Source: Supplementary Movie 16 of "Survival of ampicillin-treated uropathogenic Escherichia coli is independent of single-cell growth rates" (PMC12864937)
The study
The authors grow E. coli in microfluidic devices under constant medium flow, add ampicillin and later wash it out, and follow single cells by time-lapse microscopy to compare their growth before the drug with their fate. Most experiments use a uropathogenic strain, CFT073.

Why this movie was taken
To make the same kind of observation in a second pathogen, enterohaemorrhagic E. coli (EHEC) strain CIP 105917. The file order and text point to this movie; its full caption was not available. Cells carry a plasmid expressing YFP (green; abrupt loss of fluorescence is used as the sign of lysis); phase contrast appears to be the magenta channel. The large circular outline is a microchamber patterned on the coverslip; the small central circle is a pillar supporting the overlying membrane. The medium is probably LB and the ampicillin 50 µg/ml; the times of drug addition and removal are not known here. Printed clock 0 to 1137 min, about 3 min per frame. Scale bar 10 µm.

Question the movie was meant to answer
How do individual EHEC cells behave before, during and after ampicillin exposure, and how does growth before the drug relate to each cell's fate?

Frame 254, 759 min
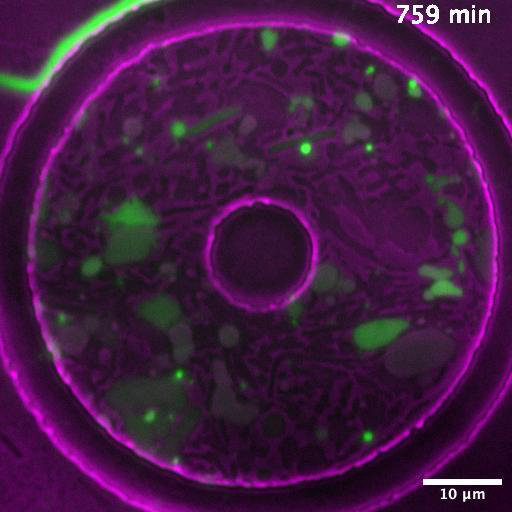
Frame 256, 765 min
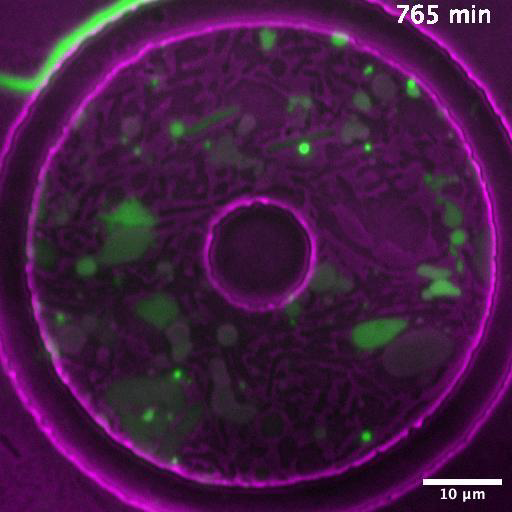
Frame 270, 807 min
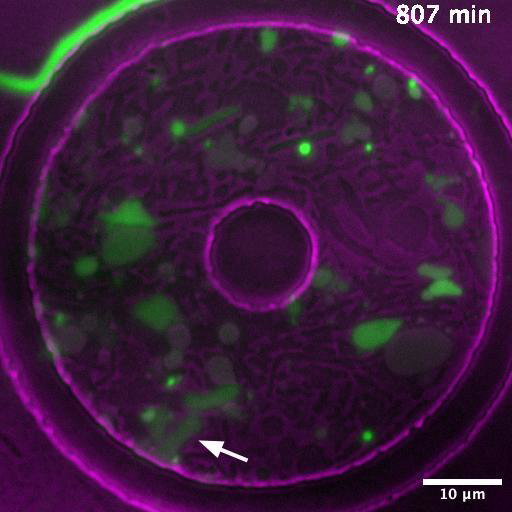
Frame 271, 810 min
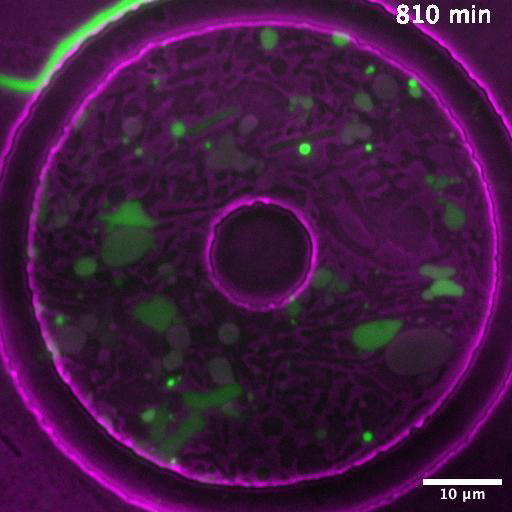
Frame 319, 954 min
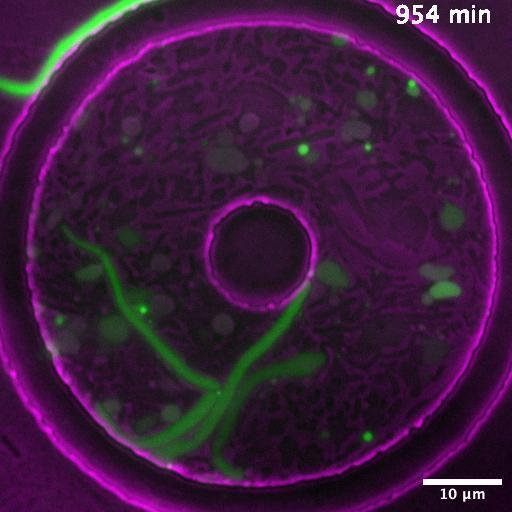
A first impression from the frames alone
A wall-damaged body brightens, grows a tail and meets the recovering filament: possible second recovery attempt or fusion. Seen: a faint body left of and below the pillar becomes brighter and better defined from about 681 to 843 min, in the same period as the arrowed rod's regrowth. At 876 min it has an elongated tail. At 909 min the longest filament's curled tip lies at this body's position with similar YFP. By 942 min the filament runs straight past and the main body is no longer distinct, while a dimmer rounded body remains beside it. Inference: the body may have resumed protein synthesis after washout. It could then have burst, been pushed aside, fused, or contributed the narrow distal segment that soon separates. The last option would weaken the conclusion that all regrowth comes from one cell.

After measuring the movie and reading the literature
Amoeboid damaged cell splits beside regrowing filament
After ampicillin is washed out, one irregular, apparently wall-damaged cell body brightens, pushes out a lobe, and separates into two pieces just as a regrowing filament pushes against its thinning neck, with no sign that the two cells fuse.

Three things cannot be tested here: whether the body makes new protein, whether it lacks a wall, and whether the filament caused its split. One test went partly against the causal reading: the neck was already thinning before the filament arrived. This is one body in one movie.

The first reader saw a faint body brighten, grow a tail and meet the recovering filament, and asked about second recovery or fusion. The sighting is real; fusion is not supported.

The body appears as a faint patch around 480-510 min and enlarges from about 10 to 17.5 um2, starting while ampicillin still flows. From about 735 to 850 min its integrated YFP rises over 40% with little change in area, while most persisting bodies dim. New synthesis is the simplest account. Uptake is not excluded, because part of the rise coincides with lysis of a nearby bright rod and a touching vesicle loses signal. The body extends a lobe at frames 284-292, before the filament reaches it.

The neck then fades and narrows until frame 303. Between frames 304 and 305, as the filament tip arrives, the connection drops to background, about 1 um ahead of the thresholded tip. The lobe becomes a near-round sphere of unchanged brightness, with a remnant on the other side: separation, not bursting. The filament may have completed the split or only coincided with it; I put its involvement at 0.6. About seven pale bodies were touched by regrowing filaments; one split clearly and one possibly.

The tip advances smoothly, and its thin end was present before contact, so the narrow distal segment is best read as the filament's own tip. The 'curled tip' at 909 min was the body lying over it. Nothing here weakens the conclusion that the visible regrowth comes from the arrowed cell. The detached sphere fades under the growing colony and no rod is seen leaving it, but the site is then hidden.

Amoeboid bodies that enlarge or fragment appear in 2 of 4 other movies opened (S6, S7); none splits at a filament, and in S6 a rod merely notches one. A round body in S2 dims and is lost.

The source paper reports amoeboid forms, fragmentation and regrowth or lysis, but no passage I read describes this body; the Fig. S4 image could not be opened. The nearest opened paper already reports amoeba-like crawling, fission and regrowth from detached parts. What is left is one candidate for neighbour-assisted fission, needing wall and membrane dyes, two-colour strains and more events.

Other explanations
1. Fusion, or the body supplying the distal segment. For: contact, similar YFP, narrow tip that later separates. Against: both pieces stay outlined, smooth tip advance, tip thin before contact. Probability 0.03.
2. Brightening from focus, display or shape. For: image steps near frames 250-256 and 270. Against: neighbours dim in the same frames; integrated YFP rises over 40%. Probability 0.1.
3. YFP uptake. For: a bright rod at (74,312) lyses at frames 250-254 as the body steps from about 49 to 57; the touching pale vesicle loses signal as the body gains. Against: the rise continues to about 65 by frame 280; a neighbour closer to that rod stays about 28; the pale vesicle's loss (about 8,000) is under half the body's gain (17,000). Probability 0.2.
4. Spontaneous amoeboid fission coinciding with the filament. For: such fission is published; the neck was thinning over frames 290-303; the gap opens slightly ahead of the tip. Against: the abrupt break falls in the interval of tip arrival; the filament was already pressing on adjacent vesicles, so earlier thinning could also be its push. Probability 0.4.
5. Lysis of the body at contact. Against: lobe YFP stays 43-45. Probability 0.03.
6. Second productive lineage. Against: no rod seen leaving either piece, though the colony hides the site from about frame 345. Probability 0.05.

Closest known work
PMC12074638 (opened by keyword) is nearest: E. coli persisters under ampicillin in similar membrane-covered microchambers grow and divide as L-form-like bodies, crawl like amoebae, leave parts behind, and regrow from those parts. Same: amoeboid body, lobe, fission. Left as new: only a possible example of such a body separating under the push of a regrowing filament, in an EHEC strain.
PMC12864937 (source, opened): same phenomenon in UPEC.
PMC7991099 (opened): E. coli L-forms in a microfluidic device; mechanical deformation by the device stimulates proliferation and return to rods. Differs: device and hypertonic medium, not a neighbouring cell.
PMC7434903 and PMC9603335 (search abstracts only): confinement and L-form division; pathogenic E. coli L-forms under meropenem.

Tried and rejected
Fusion and distal-segment contribution: rejected by tip tracking and outlines. Focus or gain as sole cause: disfavoured by the census. My earlier wording that the tip 'cuts through' the neck was dropped: the neck thinned first and the gap opened ahead of the thresholded tip. By eye, about seven pale bodies were touched by regrowing filaments: this one split clearly, one V-shaped pale vesicle may have been divided around frames 266-272 before vanishing, and the rest were displaced, deformed or lost; contact therefore does not usually split a body. Discarded: segmentation merged with the pale vesicle, a misplaced vesicle ROI, body areas after about frame 294 that merge with the filament, and an S2 box that missed its body (redone). Phase was too compressed to judge the wall.

